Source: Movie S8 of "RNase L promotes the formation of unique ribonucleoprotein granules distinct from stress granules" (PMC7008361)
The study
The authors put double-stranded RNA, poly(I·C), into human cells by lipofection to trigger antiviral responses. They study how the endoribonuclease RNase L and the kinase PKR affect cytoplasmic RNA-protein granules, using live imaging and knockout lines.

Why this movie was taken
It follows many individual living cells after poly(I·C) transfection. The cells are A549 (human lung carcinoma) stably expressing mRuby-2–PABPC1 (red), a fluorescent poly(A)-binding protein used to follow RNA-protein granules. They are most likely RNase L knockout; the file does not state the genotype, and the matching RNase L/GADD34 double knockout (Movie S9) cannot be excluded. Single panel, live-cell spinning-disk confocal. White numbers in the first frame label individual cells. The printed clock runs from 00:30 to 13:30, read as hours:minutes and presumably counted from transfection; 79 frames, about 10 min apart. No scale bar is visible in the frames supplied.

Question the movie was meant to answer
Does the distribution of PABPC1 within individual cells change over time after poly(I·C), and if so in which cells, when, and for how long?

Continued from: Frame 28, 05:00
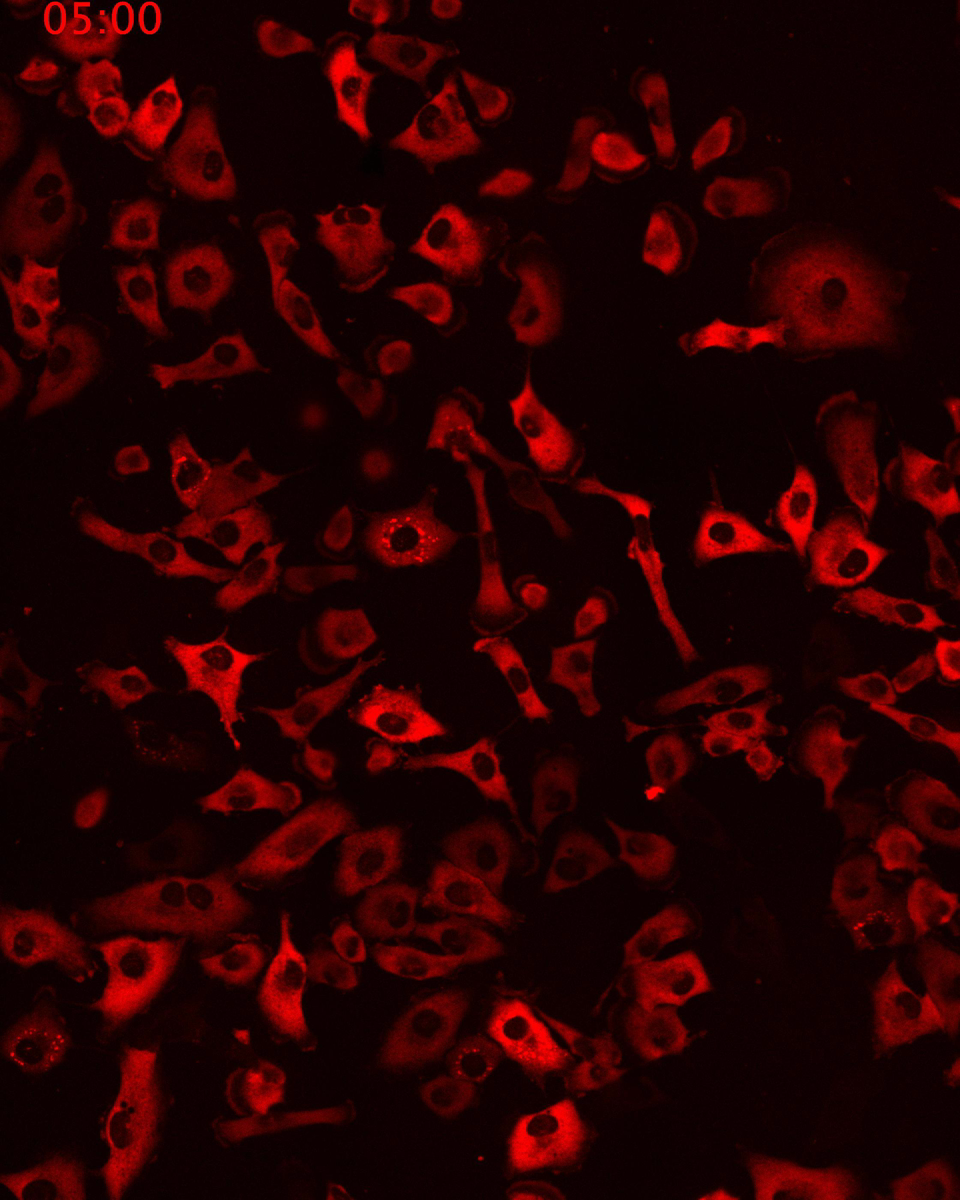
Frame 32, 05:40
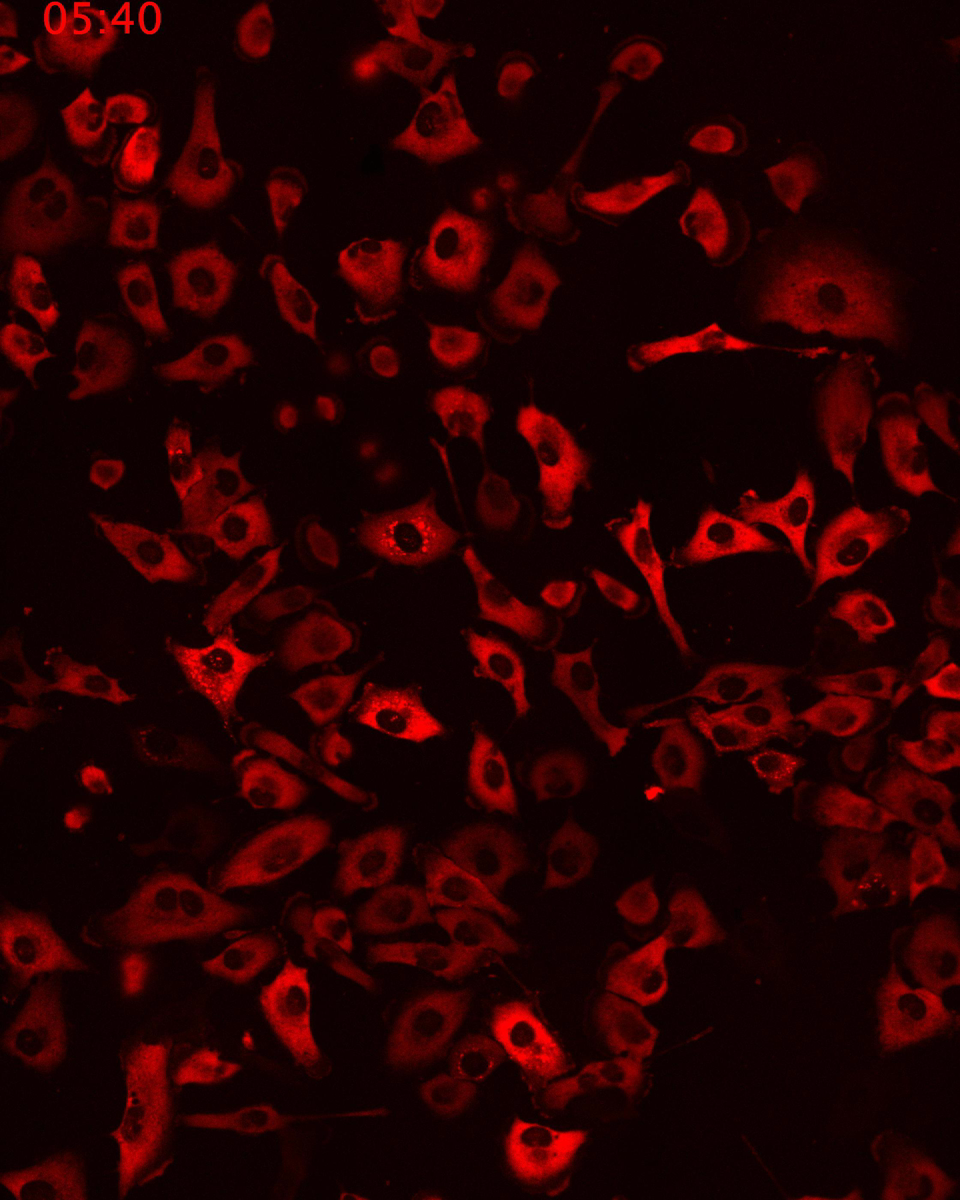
The cells are still cycling in and out of the granule state separately, and how long an episode lasts differs sharply between neighbours. The bright star-shaped cell left of centre, which had granules from 02:30 to about 03:20 and was then smooth, becomes punctate again within one step at 05:10 and is still granular at 05:40. A cell that has restored translation can therefore be tipped back over the threshold, probably by dsRNA that persists or newly escapes. The lower-left cell does the reverse: its granules fade by 05:10, and PABPC1 is diffuse from 05:20, ending an episode of over an hour and probably marking eIF2α dephosphorylation and a return to translation.

The central cell keeps its perinuclear granules, now about 80 minutes after onset, so assembly alone does not set their lifetime. The lower-right and small lower-central cells also persist. In the right-hand cluster a small cell, one of two daughters born around 04:30, is punctate by 05:40, so a newly divided cell can mount the response.

Several out-of-focus, rounded cells become pairs, probably by division, so the population is not uniformly arrested. Granular cells' nuclei remain dark.

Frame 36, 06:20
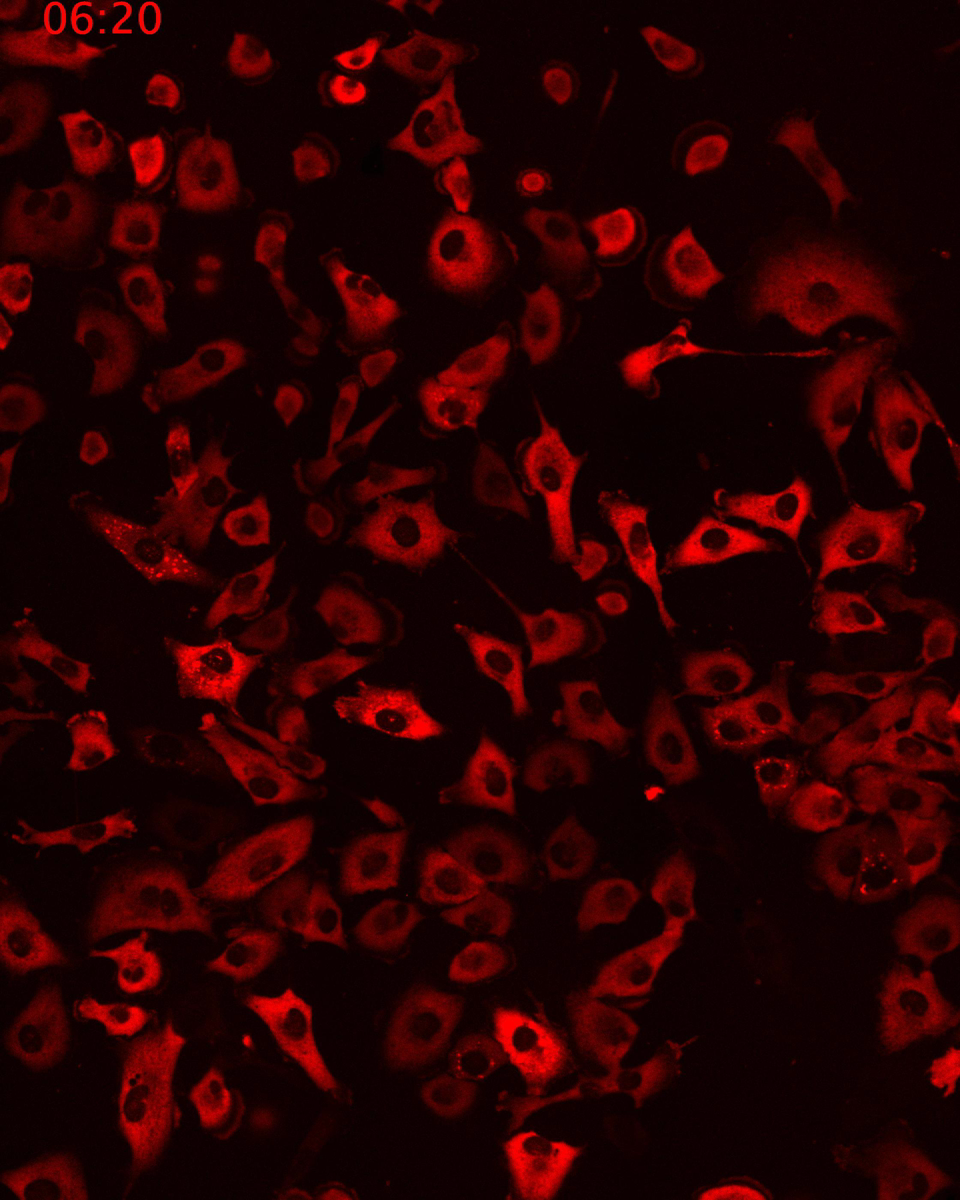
The central cell now dissolves even its mature granules, so their large size has not locked the mRNA-protein pool into an irreversible state. Its coarse perinuclear granules are intact at 05:50, shrink and fade by 06:00 and are gone by about 06:10, ending an episode of about 100 minutes. A lasting block followed by clearance within about 20 minutes suggests that eIF2α phosphorylation fell below a threshold, probably through GADD34–PP1, letting mRNA re-enter translation. PABPC1 stays out of the nucleus, so the loss is redispersal within the cytoplasm.

Meanwhile an elongated cell to its left switches on: smooth at 05:50, it holds many scattered granules at 06:00, which become more distinct by 06:20. In the right-hand cluster the sister of the small granular cell switches on at 05:50, only 10 minutes after it. The two share a division around 04:30, so they may have inherited similar dsRNA or PKR levels, though one pair cannot show it. The star-shaped, lower-right and small lower-central cells also persist, though the star-shaped cell is partly smoothing.

Above the central cell, a rounded pair respreads with smooth PABPC1, supporting division.

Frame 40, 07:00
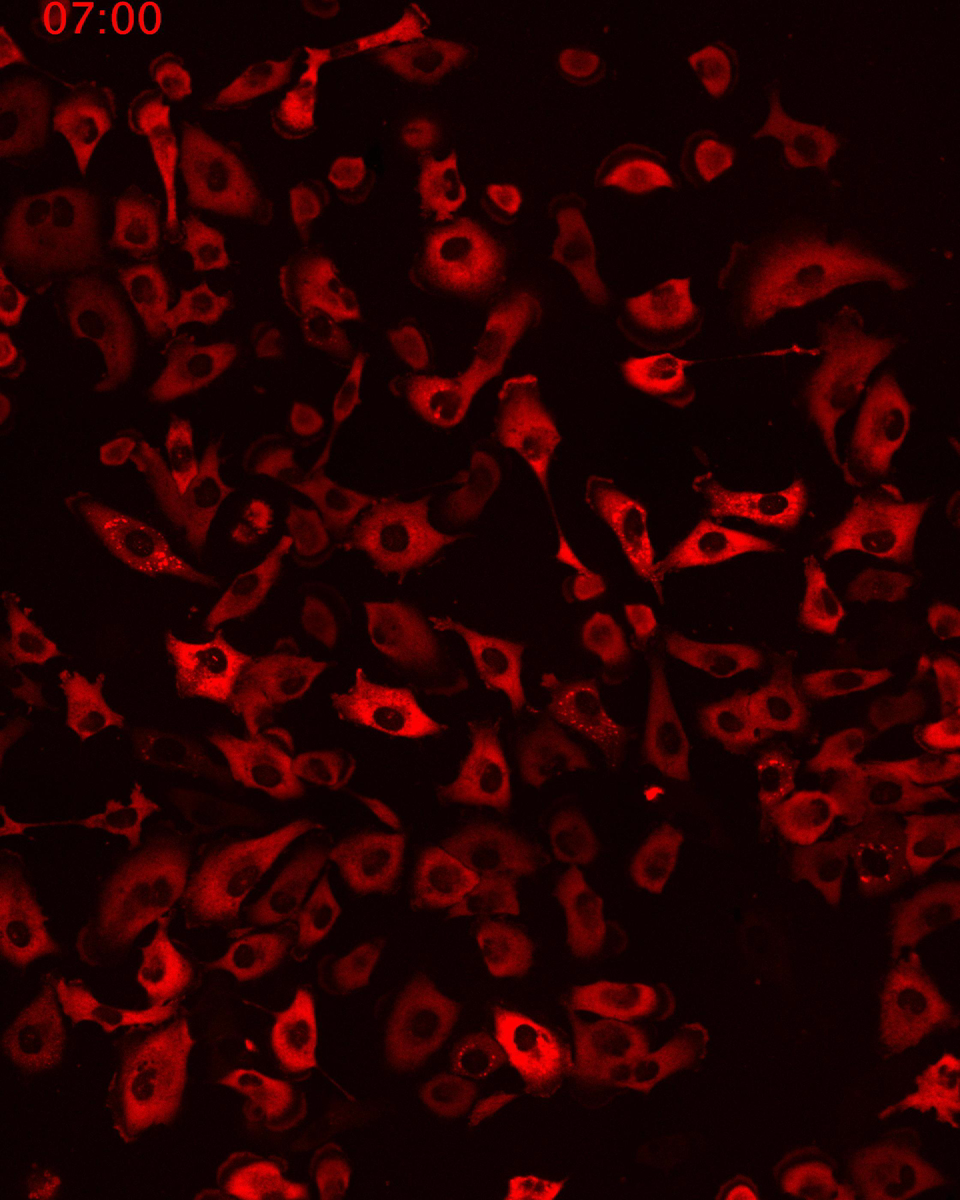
The cells still cross the granule threshold independently, and new onsets now run alongside recoveries. A spindle cell right of centre is nearly smooth at 06:20, granular throughout at 06:30, and softening only slightly by 07:00; a bright cell beside it follows by 06:40. The spindle is a daughter of cell 6, and its own sister next to it stays smooth, so shared birth does not force a shared response. A dimmer cell nearer the centre becomes punctate by 06:50; poly(I·C) is probably still reaching PKR in some cells this late, or delayed signalling is only now tipping them over.

Elsewhere the star-shaped cell finishes smoothing by about 06:50, after more than 90 minutes, and the sister of the small right-hand cell clears by about 06:50 while that cell stays granular. Similar onset has thus led to different recovery. Cell 53, which has carried waxing and waning puncta since 01:20, dwindles to a few perinuclear granules. The elongated cell on the left keeps its granules, now more concentrated near the nucleus, repeating the inward coarsening seen earlier. The lower-right and small lower-central cells remain granular for hours, suggesting a block that their feedback cannot overcome. Their nuclei stay dark.

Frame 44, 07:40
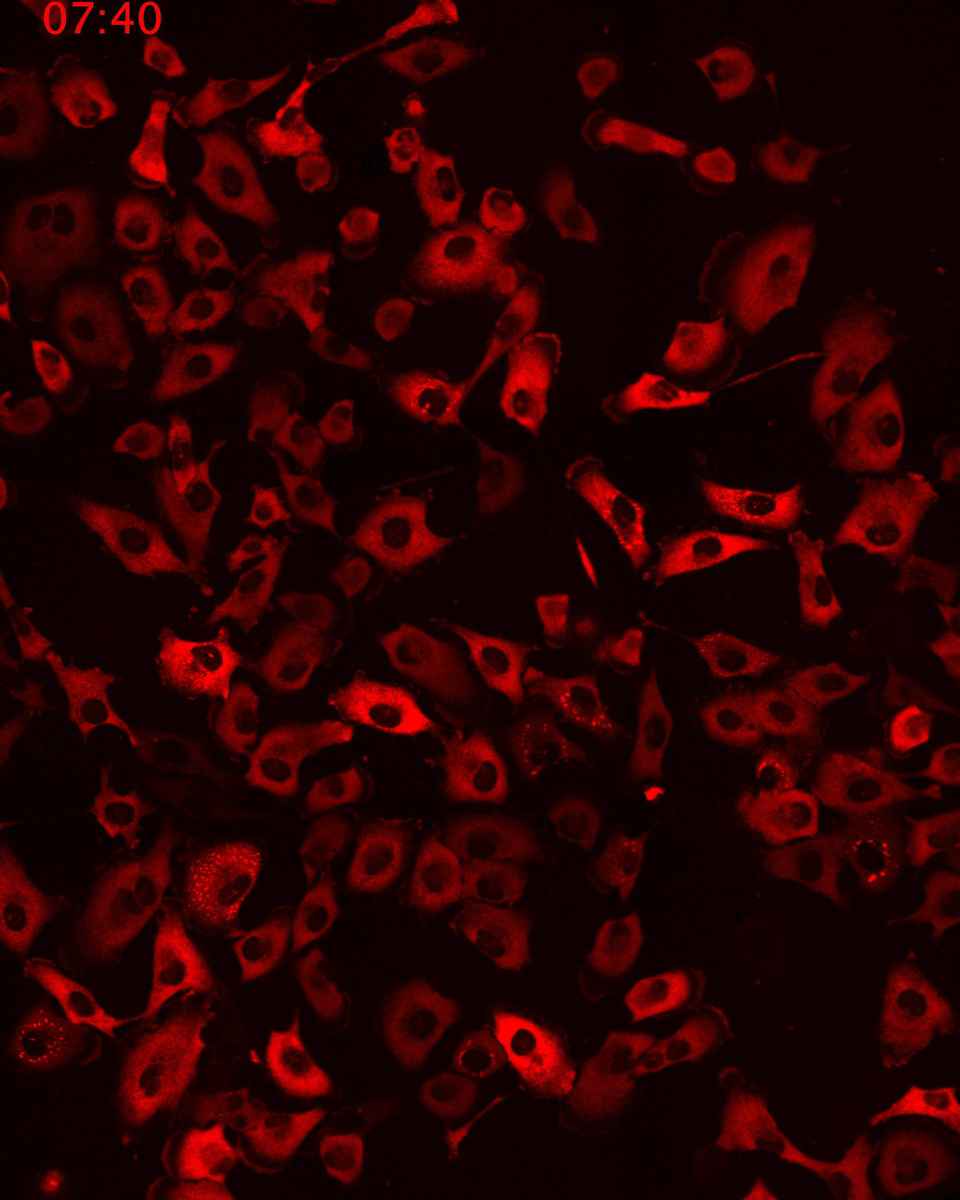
The granule cycle is still running, and its opening and closing phases now appear side by side. A large cell at the lower left is essentially smooth at 07:30, then packed with fine, scattered PABPC1 granules at 07:40. This fits abrupt nucleation across the cytoplasm once translation is blocked, before granules coarsen. Nearer the left edge, the lower-left cell that was granular from 04:00 to 05:10 switches on again at 07:10, after nearly two smooth hours, and now holds granules around its dark nucleus. A clean gap of that length means the second episode is a new block rather than leftovers of the first, probably a fresh rise in PKR activity once phosphatase feedback had waned. The dim neighbour of the late-onset cell near the centre also becomes punctate by about 07:20, perhaps by coincidence rather than signalling between them.

The elongated cell on the left does the reverse: its coarsened granules thin out over 07:20–07:30 and are gone by 07:40, about 100 minutes after onset, much like the earlier central cell. Cell 53 keeps a few bright perinuclear granules, so its clearance has stalled. The small right-hand, lower-right and lower-central responders persist.

Left of centre, a lumpy rounded cell resolves into two smooth, respreading cells, probably daughters.

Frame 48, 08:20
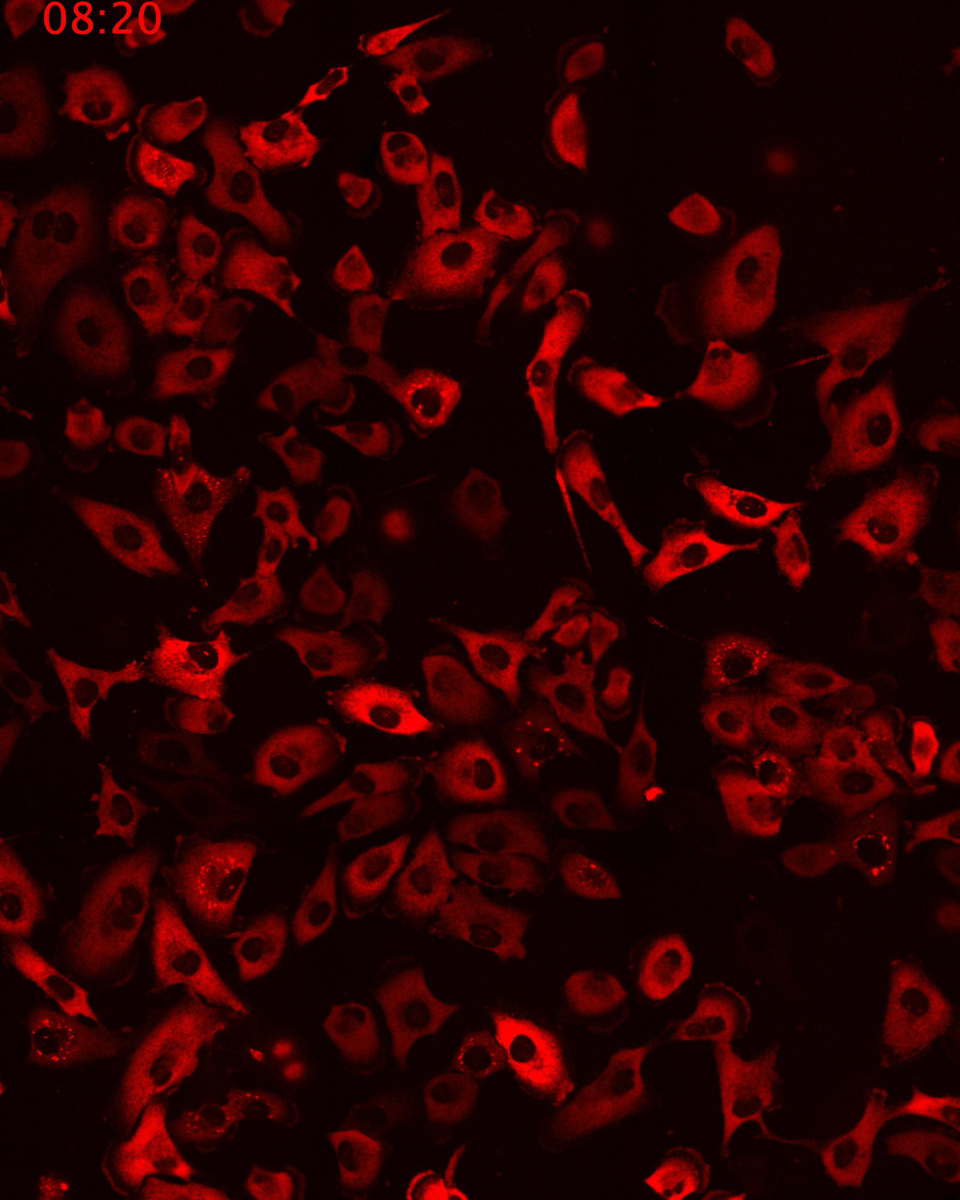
Clearance that stalls can reverse: cell 53, left with only a few perinuclear granules, regains many by 08:10–08:20. Because it never became fully smooth, this is a rebound within one long episode, probably because PKR activity and dephosphorylation are nearly balanced in it. The star-shaped cell also looks slightly grainy again, but too weakly to call a new episode.

The spindle cell right of centre clears by about 08:00–08:10, roughly 90 minutes after onset, and the late-onset cell near the centre also smooths, while its dim neighbour stays punctate. The finely granular lower-left cell coarsens to fewer, larger granules nearer its nucleus, again suggesting fusion or inward transport. Left of centre, a cell switches on abruptly between 08:10 and 08:20, and one in the right-hand cluster becomes distinctly granular. The long-lasting responders persist, their nuclei still dark.

The central cell, whose coarse granules dissolved by 06:10, rounds into a sphere within the last step, probably entering mitosis. A translation block of about 100 minutes has therefore not kept it out of the cell cycle two hours later.

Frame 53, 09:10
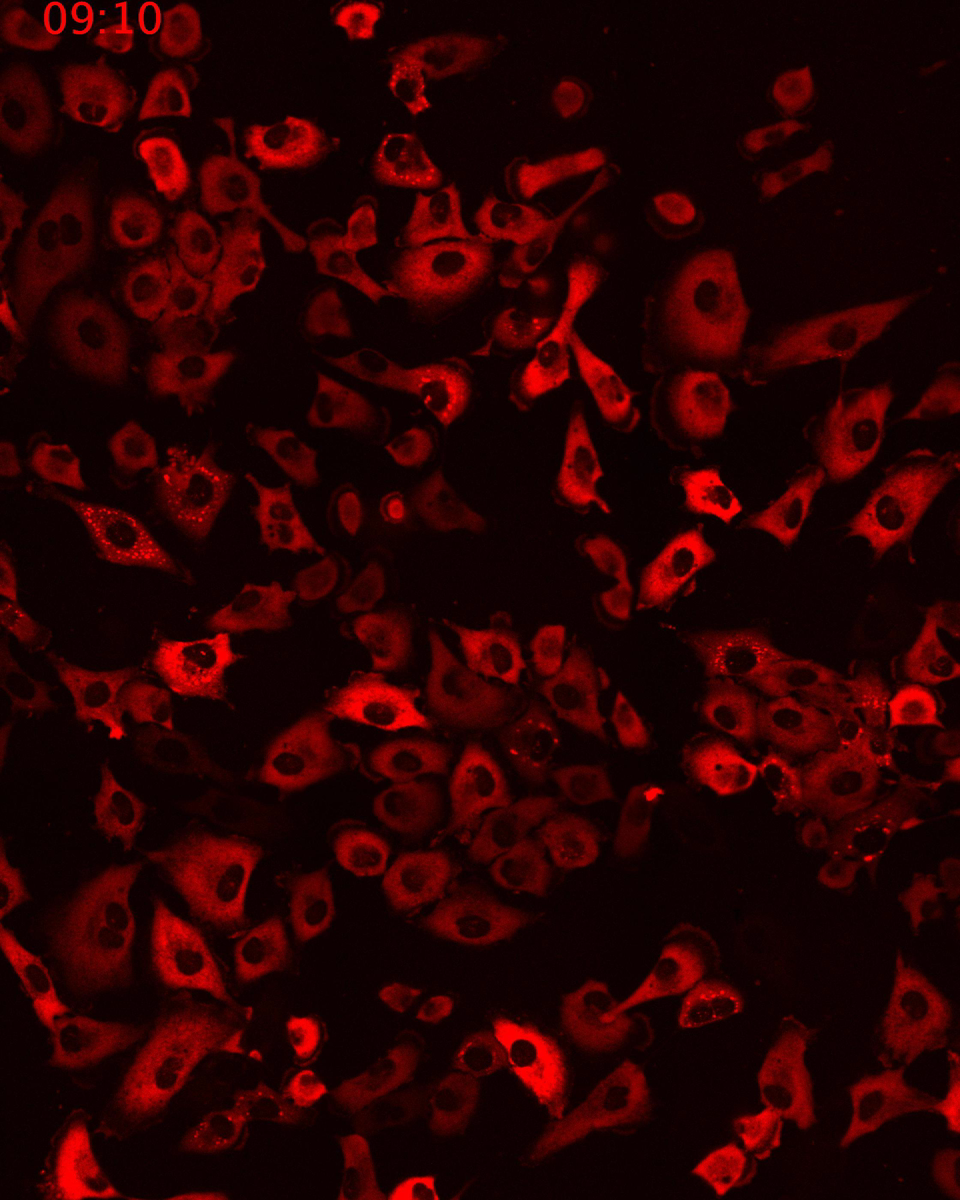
A recovered cell condenses its mRNA pool a second time: the elongated cell left of centre, cleared since 07:40, is smooth at 08:30, full of fine PABPC1 granules at 08:40 and still granular at 09:10. Its dark nucleus and steady position make the relapse clear, so one round of recovery does not protect a cell. In other RNase L-knockout A549 cells, repeated rounds have been seen with new foci of PKR [PMC9388085], which may be happening here. A cell below and right of centre switches on in the same step. Two upper cells, unequal daughters of a binucleate cell that divided around 07:20, follow at 08:50 and 09:00, nearly together.

The finely granular lower-left cell is smooth by 08:30, about 50 minutes after onset; its neighbour near the left edge clears by 09:00, after roughly 100 minutes. Cell 53 keeps coarse perinuclear granules.

A small cell left of centre, granular since about 01:10 and mostly faded by 08:00, shrinks and at 09:10 breaks into fragments on its neighbour. It probably dies, so a long episode can precede death, although one cell cannot show cause.

The central cell's sphere becomes two bodies by 09:00, supporting mitosis. Nuclei of granular cells remain dark.

